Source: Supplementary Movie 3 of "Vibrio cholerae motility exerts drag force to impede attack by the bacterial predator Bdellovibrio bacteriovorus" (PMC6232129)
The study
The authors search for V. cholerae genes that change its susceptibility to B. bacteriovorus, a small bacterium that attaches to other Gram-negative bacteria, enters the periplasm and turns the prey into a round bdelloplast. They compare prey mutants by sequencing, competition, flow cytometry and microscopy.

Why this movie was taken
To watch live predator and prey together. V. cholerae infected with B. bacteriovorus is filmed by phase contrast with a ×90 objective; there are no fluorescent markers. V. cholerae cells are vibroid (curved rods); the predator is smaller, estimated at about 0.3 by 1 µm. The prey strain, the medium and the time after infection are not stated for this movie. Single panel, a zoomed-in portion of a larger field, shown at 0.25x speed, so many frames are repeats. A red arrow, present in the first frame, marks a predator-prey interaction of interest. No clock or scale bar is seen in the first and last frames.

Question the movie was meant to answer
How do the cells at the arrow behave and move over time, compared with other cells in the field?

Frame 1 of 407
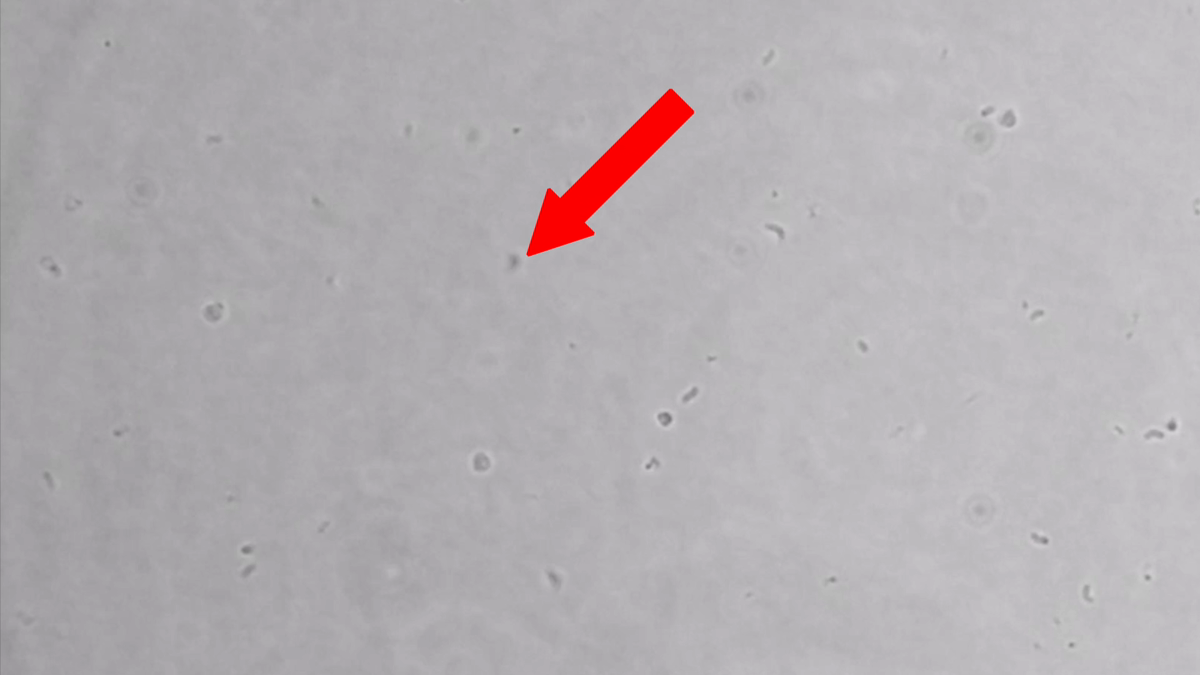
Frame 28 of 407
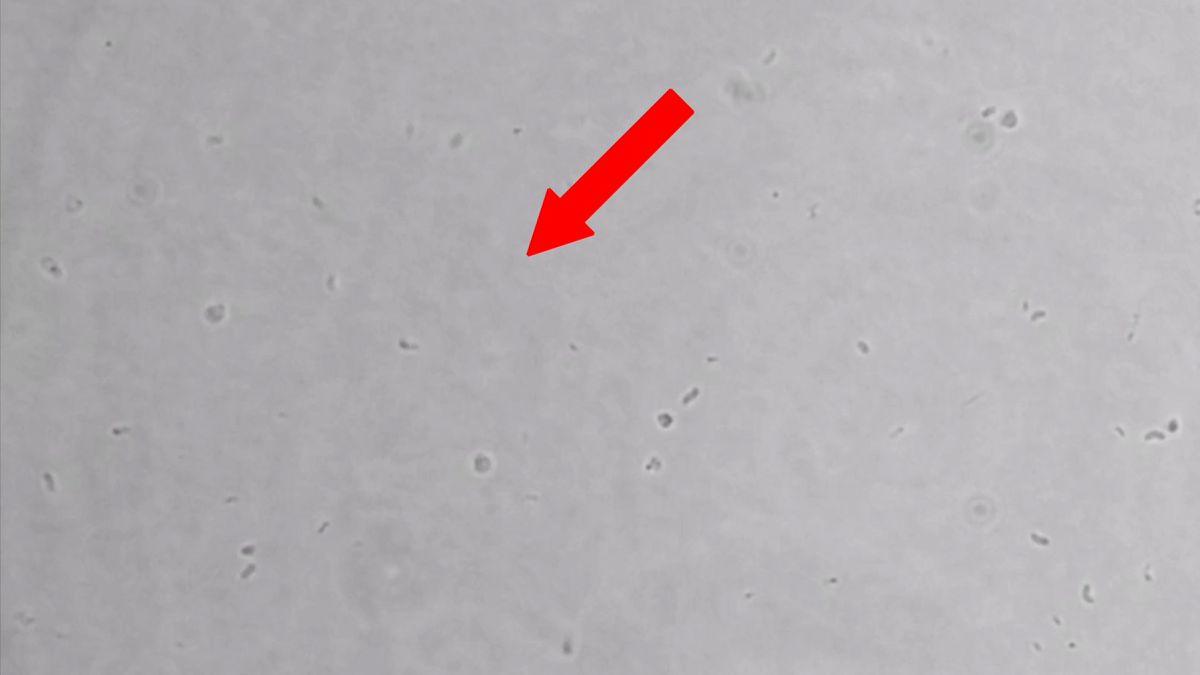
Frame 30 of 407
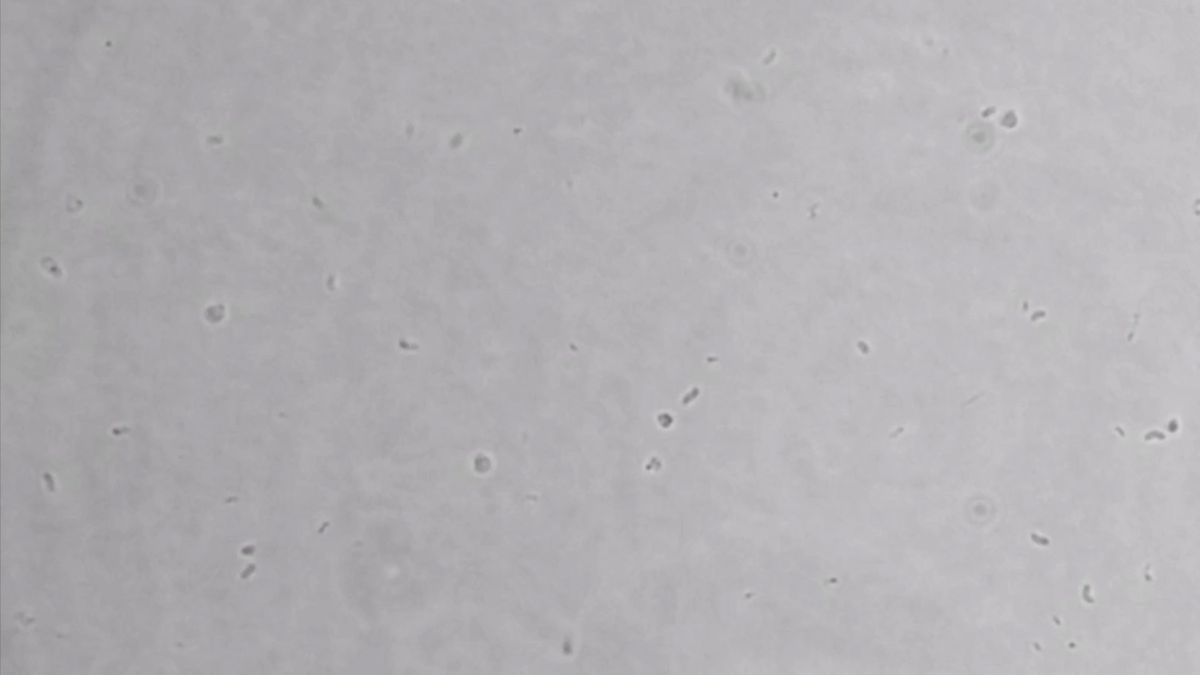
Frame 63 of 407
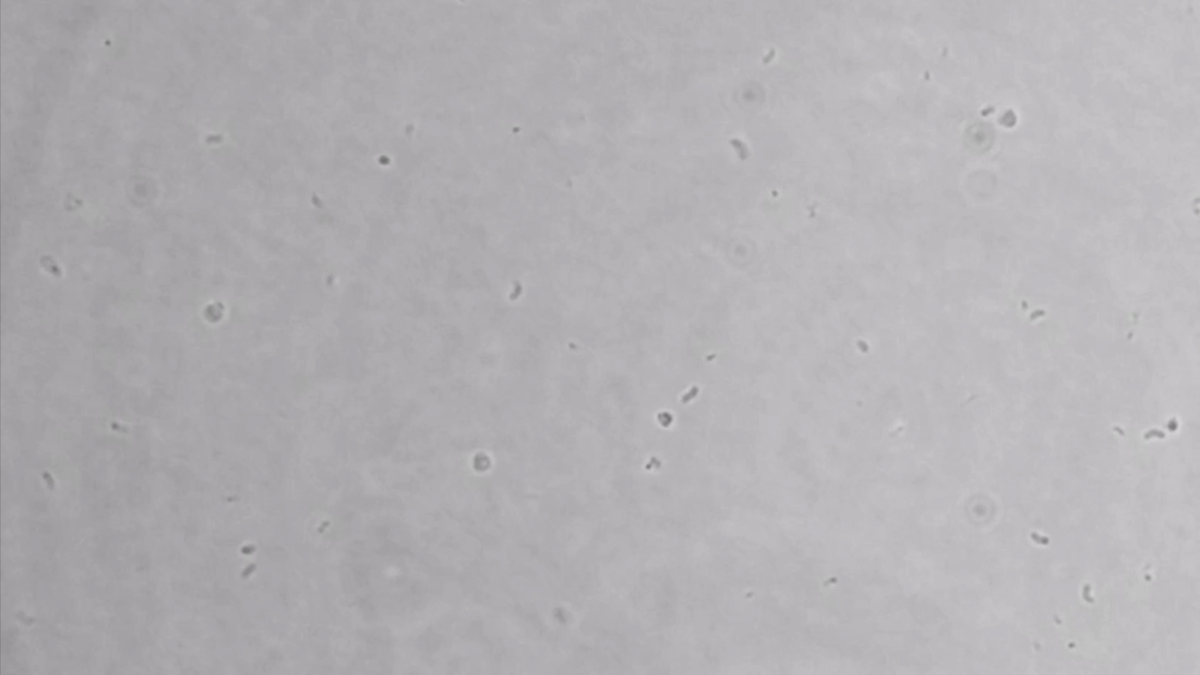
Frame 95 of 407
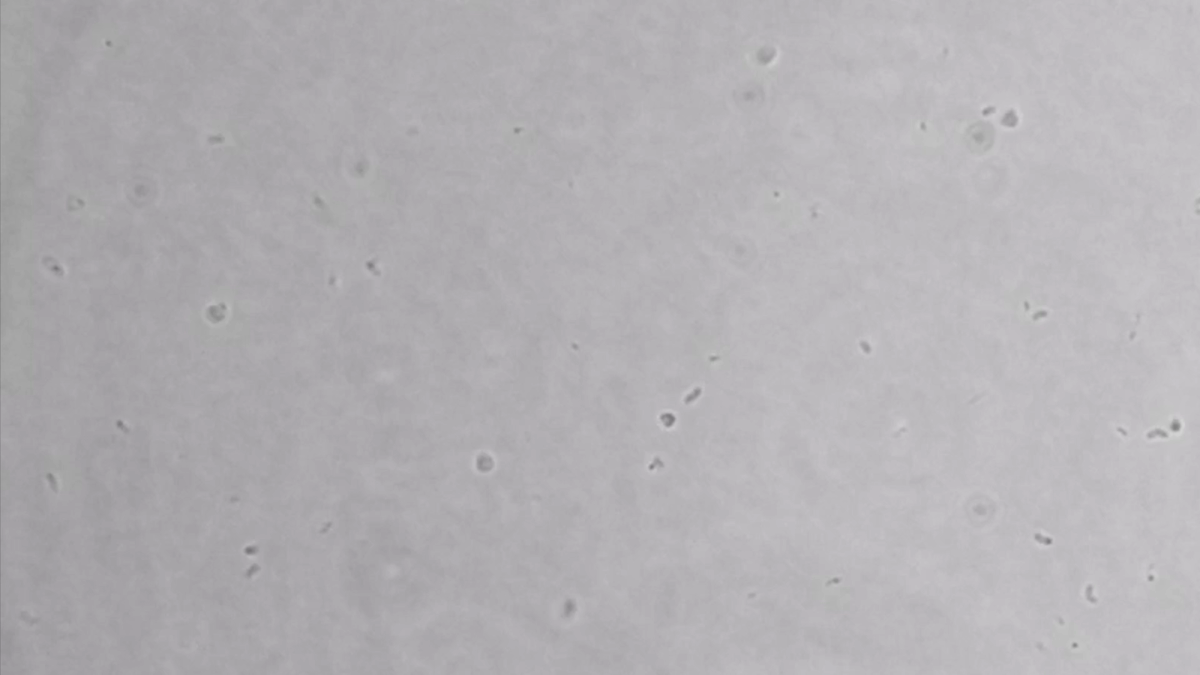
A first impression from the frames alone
A vibrio shuttles back and forth along one short line with near-fixed turning points. Seen: the cell moves toward the bottom edge (frames 1-28), returns (35-58), goes down again (63-81), returns (93-104) and goes down once more (116-127). It is not visible at 139. Sideways position barely changes, the stroke is only about two to three cell lengths, and the two inner turning points at about 58 and 104 nearly coincide. Successive like turns are roughly 45-50 frames apart. The notes never describe this cell. Known: V. cholerae can reverse its polar motor. Inference: repeated reversals at regular intervals without reorientation could be a rhythmic run-reverse state, a cell on a compliant tether, or a cell moving between two obstacles. An attached predator is possible but not resolved.

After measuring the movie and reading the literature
A cholera cell reverses four times, then leaves
One swimming cholera bacterium reversed four times in a row along the same short line and then swam out of view past its earlier turning points, which fits ordinary motor reversal better than a tether or a trap, although the cause was not tested.

What was not tested comes first. Motor direction, real speed, motion in depth and the path after frame 136 cannot be measured here, so the mechanism is inferred from one cell.

V. cholerae swims with one polar flagellum. When the motor switches, the cell backs up along its path; the next switch usually brings a sharp turn, the flick. The question was whether one cell in Movie 3 shuttles between fixed points at a steady rhythm.

The shuttling is seen. After removing repeated frames, the cell went down, up, down, up and down again along a line 20 px (sd) long and 3.5 px wide. It is 1 of 14 tracked swimmers in Movie 3. None of 86 tracks in the other movies made three or more turns on one line; nine made two, all in infected samples. So four turns are rare here, while two are not.

The stronger claims fail. The turning points agree within 10 px, but the cell began above both upper turns, and on its last pass went through both lower turns at full speed and out of the field. That last stroke is a departure. Half-strokes of about 28, 18 and 35 frames are not regular. Random run lengths match turning points this well in 4-16% of simulations, and the cell was chosen for its looks. A tether, obstacles or an oscillator is poorly supported, though a tether that formed and then broke is not excluded. Slow lower turns and abrupt upper turns remain unexplained.

The simplest account is run-reverse swimming. Under an assumed 30 fps playback, runs last 0.15-0.29 s, within the published range, and consecutive reversals are known. Against this, published flick probability is 88-93%, so two missed flicks are unusual. A slow cell should flick less, and this one was fourth slowest of 14 by one measure, which is only weak support.

Could the predator matter? Reversals were commoner in infected Movies 2 and 3 (6/224 and 13/251 mobile captures) than in the uninfected movie (3/575). By cell the difference is not significant (p = 0.10). Turns of 60-140 degrees also occur in infected samples, and no attached predator is resolved.

The source paper, in the passages and figures read, uses these movies for a dragging speed and does not describe this motion. The nearest paper, PMC8478464, already documents the kind of motion. Interest is low.

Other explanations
Compliant tether or elastic anchor (5%). For: slow lower turns, straight path. Against: it crosses both former limits at undiminished speed, and upper turns are abrupt. A tether that formed after frame 1 and broke at about frame 120 is not excluded.
Two obstacles (3%). For: similar turning points. Against: nothing visible at either end, and the cell passes both positions.
Rhythmic oscillator (4%). For: like turns 46 and 53 frames apart. Against: half-strokes of 28, 18 and 35 frames, only two periods, one cell.
Attached predator slowing the cell and suppressing flicks (6%). For: infected sample, somewhat slow cell, and the paper's 29.4 µm/s for dragging cells. Against: no second body resolved, and no cell with a visible predator was compared.
Two cells crossing, drift or repeated frames (2%). Against: track without gaps, drift 2 px or less in frames tested, repeats removed.

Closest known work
Nearest: PMC8478464 (opened, passages), 3D tracking of V. cholerae. Same: straight-back reversals, sub-second runs, backward runs retracing forward runs, consecutive reversals. Differs: bulk swimming about 135 µm from the surface, mostly with flicks, no predator, about 90 µm/s. Left as new: only that one cell in an infected sample made four such turns in a row, which is an anecdote.
PMC11708025 (opened, passages): back-and-forth without flick, reported for filamentous V. cholerae and at a mucin border. Differs in cell form and setting.
PMC6232129 (source, opened).
Not opened: PMC4640873 (V. alginolyticus run intervals); PMC4624765 and PMC7096442 (near-surface motility and MSHA pili).

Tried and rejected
First track jumped to the arrow because the median image held it; redone with an arrow-free median. Time-matching Movie 3 to Movie 1 to follow the cell below the crop failed, and its control failed. Search for a predator on the cell in enlarged crops: none resolved. Search for a paper on speed-dependent flicking gave no direct hit. The angle classifier of a check found only 2 of this cell's 4 turns, and the reversal detector of a check found 3; only the line-and-turn scan found all 4, so counts from checks are lower bounds.

